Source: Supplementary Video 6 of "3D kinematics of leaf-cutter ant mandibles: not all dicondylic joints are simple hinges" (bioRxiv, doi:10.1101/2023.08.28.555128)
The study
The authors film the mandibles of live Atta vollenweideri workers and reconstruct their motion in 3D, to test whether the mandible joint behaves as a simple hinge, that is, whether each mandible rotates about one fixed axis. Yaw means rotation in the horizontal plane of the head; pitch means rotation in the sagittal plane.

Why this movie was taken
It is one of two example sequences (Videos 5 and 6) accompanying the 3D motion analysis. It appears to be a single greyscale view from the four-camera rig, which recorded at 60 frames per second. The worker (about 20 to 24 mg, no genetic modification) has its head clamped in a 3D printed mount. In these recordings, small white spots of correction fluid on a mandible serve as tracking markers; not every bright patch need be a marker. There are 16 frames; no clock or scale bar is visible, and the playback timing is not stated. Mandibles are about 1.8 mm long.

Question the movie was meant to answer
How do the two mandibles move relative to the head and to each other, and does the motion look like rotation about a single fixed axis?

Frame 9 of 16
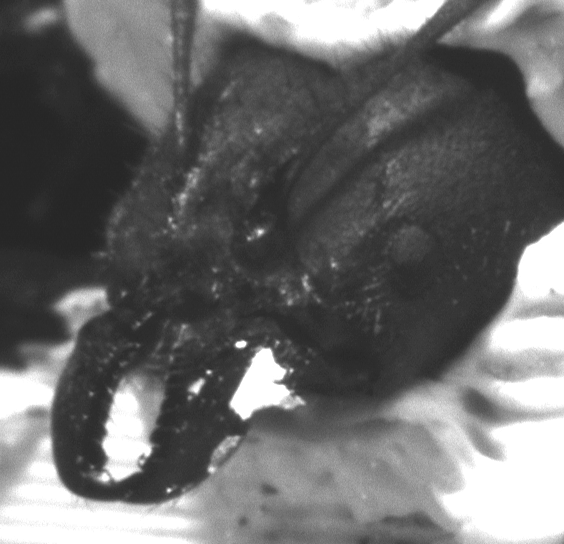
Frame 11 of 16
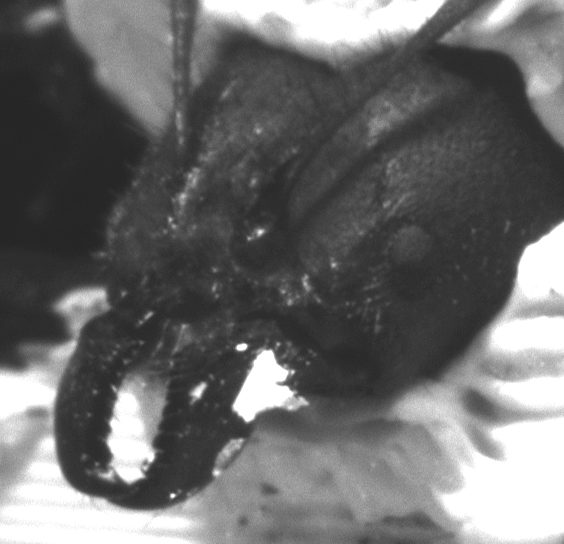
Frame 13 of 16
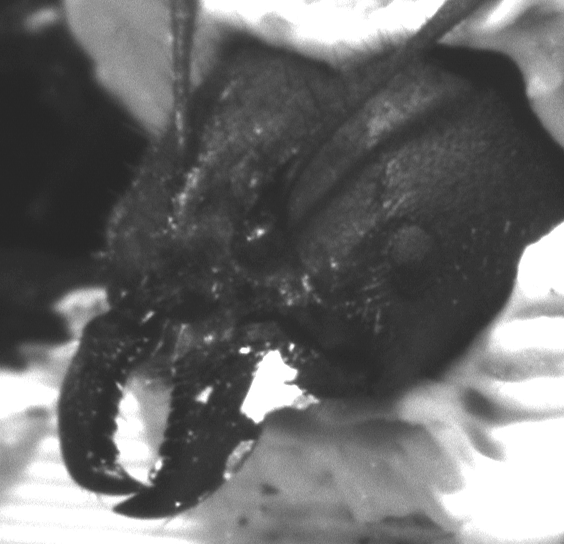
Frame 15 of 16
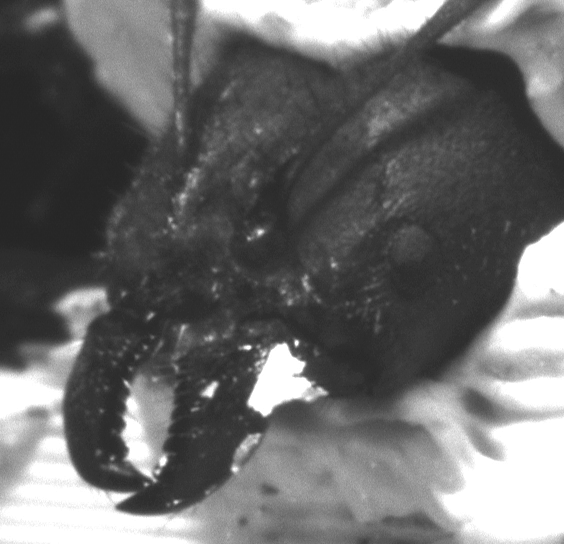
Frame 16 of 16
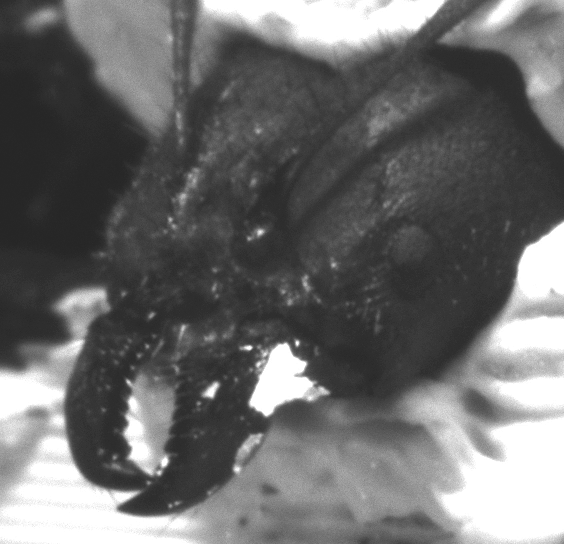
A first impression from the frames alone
Two-step release: the outward yaw frees first, the displacement along the blade about two frames later. Seen: the outward swing speeds up between frames 11 and 12, the same step in which the tips visibly separate. In frames 12 and 13 the patches still move slightly away from the head. They reverse headward only between 13 and 14, while sideways motion continues. Inference: if one constraint held the blade on one axis, both components should release together. Their separation suggests two partly independent freedoms, perhaps held by two contacts (tip against tip, then far tip against the near inner margin). Staggered muscle activity is an alternative.

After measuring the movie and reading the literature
Ant jaw swings sideways before springing back up
In the one jaw crossing filmed here, in one ant, the left jaw first swings outward while still pushed down, then about two video frames later springs back up within a single frame; a springy joint let go by the other jaw would explain this, but neither contact nor force was measured.

What cannot be tested here comes first: contact between the mandibles, force, muscle activity, and whether the pattern recurs. Everything below rests on one crossing in one ant (1 of 1).

If a leaf-cutter ant's mandible joint were a simple hinge, the mandible would travel along one arc. Here the left (near) mandible leaves its arc and returns, and the question is whether its sideways and vertical motions are released separately. In part they are. The head was still to 0.1 px. Video 5 shows the same head in the same view making a nearly pure yaw movement, so its path serves as a ruler, with 0.1-0.2 px scatter. Against it, 3 of 3 patches are pushed about 7 px off the path while yaw nearly stalls. Yaw then rises from step 9-10 and first peaks at 11-12, whereas the offset persists to frame 13 and falls to between -0.7 and +1.3 px at frame 14. The pitch snap therefore occupies a single frame step, about two frames after the first yaw peak.

Several measurements limit this. The ruler is extrapolated for the most closed positions; only one patch has frames 12 and 13 inside its range. A two-component fit shows pitch still rising during 10-12, so a steady offset is secure only for 12-13. Yaw may quicken again in the snap itself, although the size of that pulse depends on the axis chosen. The first reader's 'along the blade' motion is pitch in the side view, and the blades stay crossed in outline.

The simplest explanation, inferred, is one contact: the other mandible holds this one down, which blocks pitch but not yaw, until the blocking edge is passed and a springy joint recoils. The paper shows such recoil in a live ant and in a dissected head. Two successive contacts are possible but not needed. Staggered muscle activity is less likely for the snap but not excluded.

The source paper plots this event: Fig. 4b-iv shows the descent, sideways run and jump in 3D. Its text covers yaw with pitch, elasticity and contact reaction; I found no description of the order of release in the passages read here or in the published version, PMC10577034. What is left as new is only that timing. Dracula ants, whose mandibles press and slip past each other, are a distant parallel. Many crossings filmed faster, with the contact visible, would settle whether the order is regular.

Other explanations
1. Two successive contacts, as the first reader proposed. For: the first yaw peak coincides with the near tip clearing the far outline at 11-12, and yaw may have two pulses. Against: yaw already rises from 9-10, the far mandible shows no jump at 11-12, and the second pulse depends on the axis chosen. About 0.2.
2. Staggered muscle activity causing the pitch snap. For: the ant is alive and opening this mandible. Against: return near the hinge path within one frame, and recoil in dead tissue; the paper describes one opener-closer pair per mandible. No recording of muscle exists. About 0.1. Muscle may well drive the yaw.
3. Pure hinge motion seen obliquely. Excluded for the snap: 7 px departure against 0.1-0.2 px scatter, in range on the top patch for frames 12-14.
4. Artefact (drift, splice, glare). Head still, no splice, and the authors' markers agree. About 0.02.
5. Delay due only to coarse sampling. The lag between first yaw peak and pitch snap is two frames, known to about one frame; a shorter true lag is possible, zero is unlikely.

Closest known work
Nearest: PMC10577034, the published version of the source (targeted passages read). Same mandibles, combined yaw and pitch, spring-back, and contact proposed as inducing pitch. Left over: only the timing order, already plotted but not found in words.
PMC6304126 (targeted passages read): Dracula ant. Tips press together, one mandible is pushed backward and then slides over the other. Same general idea of contact and release; differs in microsecond strikes and in the spring being in the blade.
PMC8790333 (search opening only): parasitoid wasps with more than one mandible freedom.
PMC7289866 (search opening only): termite snapping mandibles.
The Odontomachus out-of-plane study cited by the source was not found or opened.

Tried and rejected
A check (first tracker) printed nothing and was replaced by; a check failed on a coding error and was rerun as a check. Wrong template matches for the small patch in Video 5 were dropped. A distal dot and a small bright spot near the base tracked less well and were not used as evidence. Frame-difference traces of Videos 2, 3 and 7 gave no usable recoil. No pixel-to-mm scale was derived. After the review request, the claim of a pitch plateau over 10-13 was narrowed to 12-13, 'full' recoil was changed to 'close to the yaw path', and probabilities were lowered.

